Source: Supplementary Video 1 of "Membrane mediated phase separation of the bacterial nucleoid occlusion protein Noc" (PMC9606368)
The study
The authors purify the nucleoid occlusion protein Noc, label it with a fluorescent dye, and study in vitro, without cells, how it behaves in solution and with model membranes such as giant unilamellar vesicles (GUVs).

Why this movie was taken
It most likely belongs to the experiment in which 3 µM Atto488-labelled Noc (green) is added to a chamber containing GUVs (70:30 POPC:POPG), in a potassium glutamate buffer with CTP and a short DNA carrying the Noc binding site. The caption gives no details, so this match is inferred from the text and frames. Single panel, confocal microscopy; only green is seen in the two frames checked. The thin white circle is a drawn overlay that the paper does not explain; it probably marks the outline of one GUV. Frame interval and scale are not given for this file, and no clock or scale bar is visible.

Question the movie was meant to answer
After Noc is added, where does the green signal appear relative to the vesicle, and does its shape or position change over time?

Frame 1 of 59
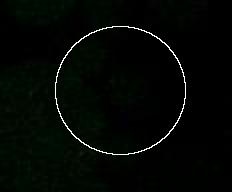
The system is a cell-free reconstruction of Noc meeting a membrane. In bacteria such as *Bacillus subtilis*, Noc protects the chromosome from the division machinery. It was long thought to stop FtsZ building a ring over the DNA, whereas time-lapse work argues that it instead corrals existing FtsZ at the division site (PMC7858058). It is a dimeric, ParB-family CTPase. Other work shows that its DNA site (NBS) helps the dimer bind CTP and close into a clamp that can slide along DNA, and that CTP binding frees an N-terminal amphipathic helix that inserts into lipid. The helix binds membrane only weakly and needs assembled Noc–DNA complexes, so Noc recruits chromosomal DNA to the cell membrane (PMC4331003). Here the vesicle probably stands in for that membrane, with POPG supplying the negative charge, while CTP and short NBS DNA supply the activating ligands. The experiment asks whether Noc collects on the bilayer, evenly or in patches, stays in solution or enters the lumen.

For now, Noc shows no detectable accumulation at the membrane: no Atto488 rim or patch follows the drawn outline. Only a very faint haze, slightly stronger on one side, lies outside the outline and partly within it, too weak to separate dissolved protein from background. Probably little labelled Noc has reached this vesicle yet, although display contrast could hide dilute protein. Because the lipid itself is not visible, the circle is our only guide to the membrane's position.

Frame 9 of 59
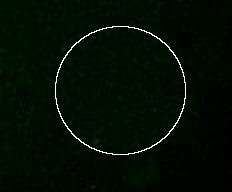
Dissolved Noc may be starting to reach this area, but it has not visibly gathered on the membrane. The Atto488 haze roughly doubles over the last three frames and spreads from one flank across most of the field. During this rise it is at least as strong over the vesicle's interior as just outside it, which is not what protein flowing in around an intact GUV should produce. Out-of-focus light or background therefore probably contributes. Compression also clips such faint signal to black in places, so arrival remains tentative.

No rim or patch marks the outline, so any Noc bound there, for example through its amphipathic helix, is below detection. An intact GUV should slow entry of a folded protein and leave a darker lumen once the surrounding protein is bright enough. The missing contrast does not show that Noc has entered: out-of-focus fluorescence, weak signal or a vesicle not exactly at the drawn circle could explain it equally well.

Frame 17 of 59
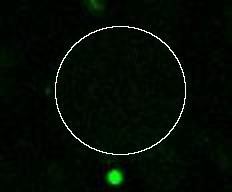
Labelled Noc now appears in compact, round bodies much brighter than the solution, faint at frame 14, bright from frame 15 and all outside the outlined vesicle. Their smooth, rounded edges suggest liquid-like condensates, in which many weak contacts between Noc dimers, perhaps bridged by NBS DNA, concentrate the protein. Aggregates or small Noc-coated vesicles could look similar at this resolution, and no fusion has shown fluidity. The bodies are mobile: two beside the vesicle are gone one frame later, while a blurred one below it becomes sharp, as if drifting or settling into the focal plane. They probably formed elsewhere in the chamber.

Just before this, the haze around the vesicle rose to about 1.4 times that over the lumen, as expected if Noc had arrived and an intact vesicle excluded it. As the bodies appear, the outside haze falls about threefold within two frames while the lumen drops only by about a fifth, leaving the lumen faintly brighter than its surroundings. A change in display scaling would alter both alike, so dissolved Noc was probably lost from solution, by condensation or by mixing. The small lumen signal is more likely background or out-of-focus light than entry, since it does not rise. No body touches the outline and no rim has formed, so membrane binding remains undetected.

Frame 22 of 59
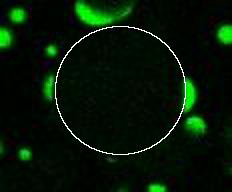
Noc-rich droplets have now reached the vesicle and are wetting its membrane. A blurred body beside the outline becomes, one frame later, a bright lens with its inner face moulded to the vesicle and its outer face bulging into solution. It stays there, enlarging slightly at first, while free bodies come and go. A second, thinner cap appears on the opposite side and shifts along the outline, and a round body now sits beside the first cap. Above, two adjoining bodies give way to one crescent around a dark, round space, probably a neighbouring GUV, consistent with fusion and spreading.

This spreading favours liquid condensates over the rigid aggregates or coated vesicles I left open earlier. Noc–lipid attraction, probably through the amphipathic helix, would compete with droplet surface tension, giving partial wetting rather than a continuous coat. Between caps no Noc rim is detectable, and the lumen stays dark, as expected if the bilayer still excludes the droplets.

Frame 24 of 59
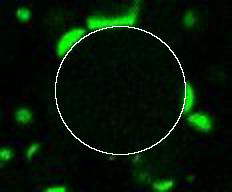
Noc condensates are now spreading over more of the vesicle and may be bridging it to its neighbour. The crescent on the probable neighbouring GUV comes up against the outline and flattens into a slab. Its lower face lies along our vesicle, while a thin arm still climbs the neighbour. A droplet that wets two membranes would be squeezed into this shape, perhaps holding them together by capillary adhesion, although contact between the bilayers themselves is not visible.

Beside the slab, a large new cap replaces a faint blur. It probably landed or moved into focus, since the older cap on that side was still visible separately one frame earlier. That older cap then disappears, by detaching, leaving the focal plane or sliding away. The cap on the opposite side persists but thins slightly, and the adjoining body stretches toward it without merging. Bare membrane still separates the caps and the lumen stays dark, so wetting remains partial and external.

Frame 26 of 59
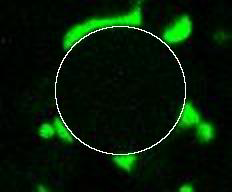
Noc condensates on the vesicle are now fusing, direct evidence here that they flow as liquids. The large cap and the slab beside it first touch, then become one continuous arc whose outer contour is nearly smooth a frame later. Surface tension would drive this coalescence, while attraction to lipid keeps the merged droplet spread along the membrane.

On the opposite side, the cap slides along the vesicle and joins its neighbouring body, but only a narrow bridge links them in the latest frame. Fusion is therefore incomplete, perhaps because the body is held on another membrane. More Noc also appears at the vesicle: a cap beneath it grows over two frames, and another appears with a round body alongside, by landing or entering focus. The lower cap's pointed outer end suggests a droplet wedged between unseen vesicles. A large curved body approaches the outline, but its concave side faces away, perhaps moulded to a neighbour.

The lumen remains dark, and bare gaps persist between caps.

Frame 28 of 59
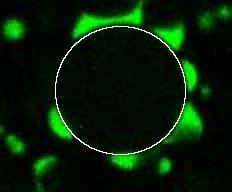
Noc droplets keep fusing and are being remoulded between membranes. The narrow bridge I noted on one side thickens until cap and body form a single tapering mass, which then broadens against the vesicle; if another membrane held that body, it did not block fusion. On the opposite side, the cap and its round neighbour give way to one larger lens in a single frame, most likely another fusion, and the lens then relaxes to a smoother, more evenly curved shape.

The long merged arc draws in at one end and thins in the middle as its outer face turns concave. A free liquid cap should bulge outward, so an unseen GUV is probably pressing into it, making it a capillary bridge. The approaching curved body now meets the outline and becomes a concave-sided wedge, probably also between vesicles.

Another cap brightens on the membrane over two frames, by landing or entering focus. The lumen stays dark and gaps remain, so wetting is still partial.

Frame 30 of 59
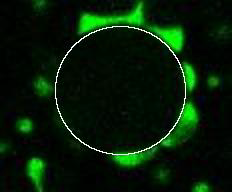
Noc droplets are still spreading and rounding on the vesicle, and one shows how loosely they are anchored in place. The fused lens narrows while staying flush with the outline, then is gone a frame later. It probably slid over the curved membrane out of the focal plane, since a detaching droplet should round up first. Quick release is still possible, because a dim round body appears nearby but cannot be traced to it. Dissolution is less likely, as most other caps persist.

On the other side, the tapering mass loses its outer corner and becomes a smoothly bulging cap. Surface tension would do this if a neighbouring vesicle stopped pulling on or confining it. The cap beneath the vesicle extends a thin edge toward this mass, nearly closing the gap, without clear fusion yet.

The long arc draws in further at one end but stays concave, and the wedge beside it flattens, so the probable capillary bridges persist. The lumen remains dark, and bare gaps still separate most of the caps.

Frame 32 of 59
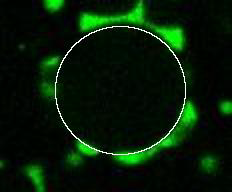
Noc condensates still arrive at and leave the vesicle as the existing ones join along its membrane. Beneath the vesicle, the thin edge I noted reaches the tapering mass, so a nearly continuous band now spans the former gap. Fusion is likely, although overlap in depth could mimic it. A new cap appears farther along, already flattened on the membrane, and keeps its shape as a dimmer body comes alongside without merging. Wetting is therefore fast relative to the frame interval, unless the cap slid into focus already spread.

On the flank, a blurred body sharpens into a wedge touching the outline, then gives way to two dim patches around a darker space. It may be spreading around a small unseen vesicle or leaving focus. On the opposite flank, a cap thins and then vanishes while still flush, again favouring sliding out of focus over detachment.

The concave arc and wedge barely change, as expected for droplets held between membranes. The lumen stays dark.

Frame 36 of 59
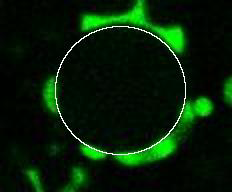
Noc condensates are sliding along the vesicle while merging and redistributing, so they adhere to the membrane without being fixed in place. On the flank, the two dim patches gather into a crescent, then a compact lens that moves steadily along the outline over the next frames. This weakens my suggestion of a small vesicle inside that structure. The cap beneath also shifts, toward the neighbouring band, and brightens. Both stay flush as they move, as expected if many weak, exchanging Noc–lipid contacts hold them on a fluid bilayer, although vesicle rotation or chamber flow could contribute.

The lower band becomes one smooth arc, supporting the fusion I left uncertain. It then thickens at one end while the other thins and dims, probably because surface tension draws liquid into the larger lobe, or because part of it slides out of focus. A round droplet beside the thin end has not visibly merged.

The concave arc and wedge keep their shapes, but a thin strand joining them is now clearer. The lumen stays dark.

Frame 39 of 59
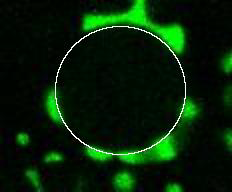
Noc condensates keep sliding on the membrane while the lower band appears to separate into two masses. The flank cap moves farther along the outline, then slows, and the cap beneath shifts the same way, narrowing its gap to the band without fusing. The band and upper bridges barely move, so whole-vesicle rotation carrying every droplet is unlikely, although neighbouring membranes could pin some of them.

The band's thin stretch fades until its far end stands as a separate, outward-bulging cap. Surface tension may be draining or pinching this neck. However, the upper arc and its joining strand thicken over the same frames, so a small change of focal plane, which would alter both at once, is at least as likely. The main lobe regains a sharp outer corner, suggesting that an unseen GUV again confines or pulls it. The round droplet beside the band leaves within one frame with no obvious growth of the cap, so contact in the image did not mean fusion.

The upper wedge also enlarges by about a seventh, so the bridge may be gaining condensate. More free droplets appear below, and the lumen stays dark.

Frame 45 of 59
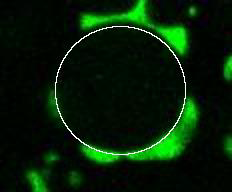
Noc condensate again looks continuous along the lower membrane, as the band rejoins the cap I described as separate. The dim neck between them brightens over several frames into a broad crescent with a smoother outer contour. In the same frames the upper arc thins by about a third, its joining strand almost breaks and the membrane-facing contour widens slightly. One cause would fit all of these: the focal plane moving nearer the vesicle's equator, where the section is widest and the gap to its neighbours narrowest. I therefore favour loss of focus over pinching for the earlier separation, and see no firm evidence that the upper bridge is draining. True re-fusion and closer-packed vesicles remain possible.

The cap on the opposite flank fades over about three frames without rounding up or leaving the outline, which the same shift in focus would explain. The cap beneath brightens and lengthens, but a notch still separates it from the band. A free droplet passes close to the flank cap without merging, so proximity alone does not ensure fusion.

The vesicle no longer sits exactly on the drawn circle: lower condensate overlaps it while the upper bridge stands off from it, a displacement of roughly 5% of the radius. This overlap is not entry, and the rest of the lumen stays dark.

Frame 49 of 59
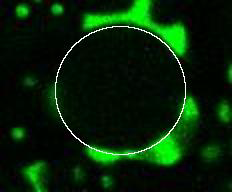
A Noc droplet probably now merges with condensate already on the vesicle. A stubby knob protrudes from the lower band's main lobe, blends into a blunt cone one frame later, and by the next has relaxed into a rounder bulge. Surface tension would drive that rapid rounding, while Noc–lipid attraction keeps the inner face spread on the membrane. The knob is already attached when it first appears, and the lobe's visible area does not stay larger afterwards, so neither a free arrival nor net growth is shown.

The notch between this band and the cap beneath fills with a thin, concave bridge, so these probably fuse too, though their thicker ends have not evened out. Toward the flank the band's neck dims again while the end cap stays bright, and the upper arc and its nearly broken strand thicken together. This reversal of the earlier change again favours a shift in focus over liquid moving between lobes.

The upper wedge and the arm beside it are nevertheless broader than before the dip, so the bridge may also be collecting condensate. The opposite flank cap fades further and drifts slightly back the way it came. More free droplets pass, and the lumen stays dark.

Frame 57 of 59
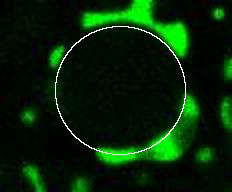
A new Noc cap comes into view on the vesicle near the end of the movie, while the condensates already there settle without forming a full coat. The cap appears dimly on a previously bare part of the flank, brightens in one frame and already creeps along the membrane. A free droplet beside it stays round and then leaves, a useful comparison: the condensate flattens where it meets lipid, though the cap may have slid into focus already spread rather than landed. The older, fading cap on that flank is now almost gone, again without rounding up.

The cap beneath slides toward the lower band, and their bridge shortens and thickens, supporting the fusion I proposed. The two thick ends remain distinct, so liquid redistributes slowly or neighbouring membranes hold them. The band's neck nearly darkens while the upper arc is thickest, then partly returns as that arc thins, with the same bulging contour, so shifts in focus remain more likely than drainage.

The upper wedge enlarges by about a tenth, so this bridge, probably pinned between vesicles, is still gaining condensate or presenting a larger section. The band's inner edge overlaps the fixed circle further, by close to a tenth of its radius, while bare membrane separates the caps and the rest of the lumen stays dark. A displaced vesicle explains this better than entry.

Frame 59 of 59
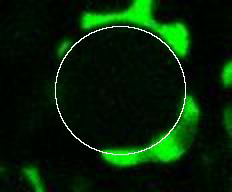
Noc condensates are still moving and reshaping on the vesicle as the movie ends, so wetting has not settled into a fixed coat. The new flank cap slides along the outline toward the upper bridge and dims without rounding up. It is probably moving out of focus, so its appearance may also have been sliding into view rather than a landing. The lower cap keeps moving toward the band while their bridge thickens, and the main lobe's sharp corner rounds, as surface tension would do if a neighbouring vesicle eased its hold. Free droplets nearby fade within one or two frames, whereas the upper bridge, including its joining strand, is essentially unchanged.

Overall, Noc gathers as liquid-like droplets that fuse and spread on the outer membrane, with no visible entry into the lumen. Many weak Noc–Noc and Noc–lipid contacts probably explain this mobile adhesion, but without controls the movie cannot separate the roles of CTP, NBS DNA and the amphipathic helix.

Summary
Noc is a chromosome-binding CTPase that, in other work, binds membrane through an amphipathic helix freed when it binds CTP. Here purified Atto488-Noc probably meets GUVs in the presence of CTP and NBS DNA. Times are frame numbers, as the interval is unknown. Up to about frame 13, only haze is present, with no membrane enrichment; it then falls about threefold outside the vesicle as compact Noc-rich bodies appear (frames 14–15). From frame 19 they flatten against the vesicle as caps with inner faces moulded to the outline. From frames 24 to 28, neighbouring caps join and smooth, as expected of liquid condensates whose surface tension competes with lipid attraction. Between frames 30 and 45, caps slide, disappear and rejoin along the lower membrane, partly through focus changes. A droplet probably merges into the lower band near frame 47. At frame 59, caps and probable bridges to unseen neighbouring vesicles remain, separated by membrane without detectable Noc. The lumen keeps a faint, steady haze, far dimmer than any droplet.

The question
The movie answers this partly. Noc signal appears first as free bodies outside the vesicle (frames 14–17), then as discrete caps on its outer surface (from frame 19), never as a continuous rim or lumen-filling signal. Shape and position clearly change: caps join (frames 24–28), slide (one moves about 30° round the vesicle in frames 33–39) and form a broad lower band (frame 45). The upper bridge stays in place but enlarges, its wedge covering about 70% more area at frame 59 than at frame 34. From about frame 40 the lower band overlaps the fixed circle while the upper bridge stands off from it. This fits a vesicle displaced by roughly 5% of its radius better than Noc entry. After frame 13 the lumen is slightly brighter than the cleared solution outside, probably from background or out-of-focus light, since it does not rise. Unlabelled lipid, a single focal plane and unknown timing leave contact, departures and rates uncertain, and the drawn line could hide a very thin rim. Without controls, the movie cannot show which ligands are required. The paper's other two movies, whose conditions are not given here, show similar bodies meeting and joining over tens of seconds to minutes with no vesicle outlined.

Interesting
1. Noc condensates probably glue vesicles together. The upper mass keeps concave outer faces and an arm pointing away (frames 30–59), as a capillary bridge would, and it gains area with time. I am moderately confident, since the neighbours are unseen. Labelling the lipid and measuring vesicle clustering with and without Noc would test this.

2. Caps slide while staying flattened, and some shift while the upper bridge stays put (frames 36–39). This suggests weak, exchanging contacts on fluid lipid, although flow or local vesicle movement could contribute. The lower band's neck dims whenever the upper arc thickens, and brightens as it thins (frames 34–59), so those particular changes probably reflect focus rather than liquid flow. I am fairly confident of the sliding, less of its cause. Fast z-stacks, FRAP of Noc and lipid, and gel-phase membranes could separate these.

3. Wetting is partial: thick caps sit beside membrane with no visible Noc. Noc's self-attraction may outweigh its lipid affinity, or the bare areas may carry a thin layer below detection. In another protein, condensates spread from partial to complete wetting of GUVs as salt changed (PMC10539446). I am confident of the pattern, unsure of the explanation. Contact angles measured across POPG fractions, salt, CTP and NBS conditions, and with a helix mutant, plus more sensitive imaging of bare regions, would help.

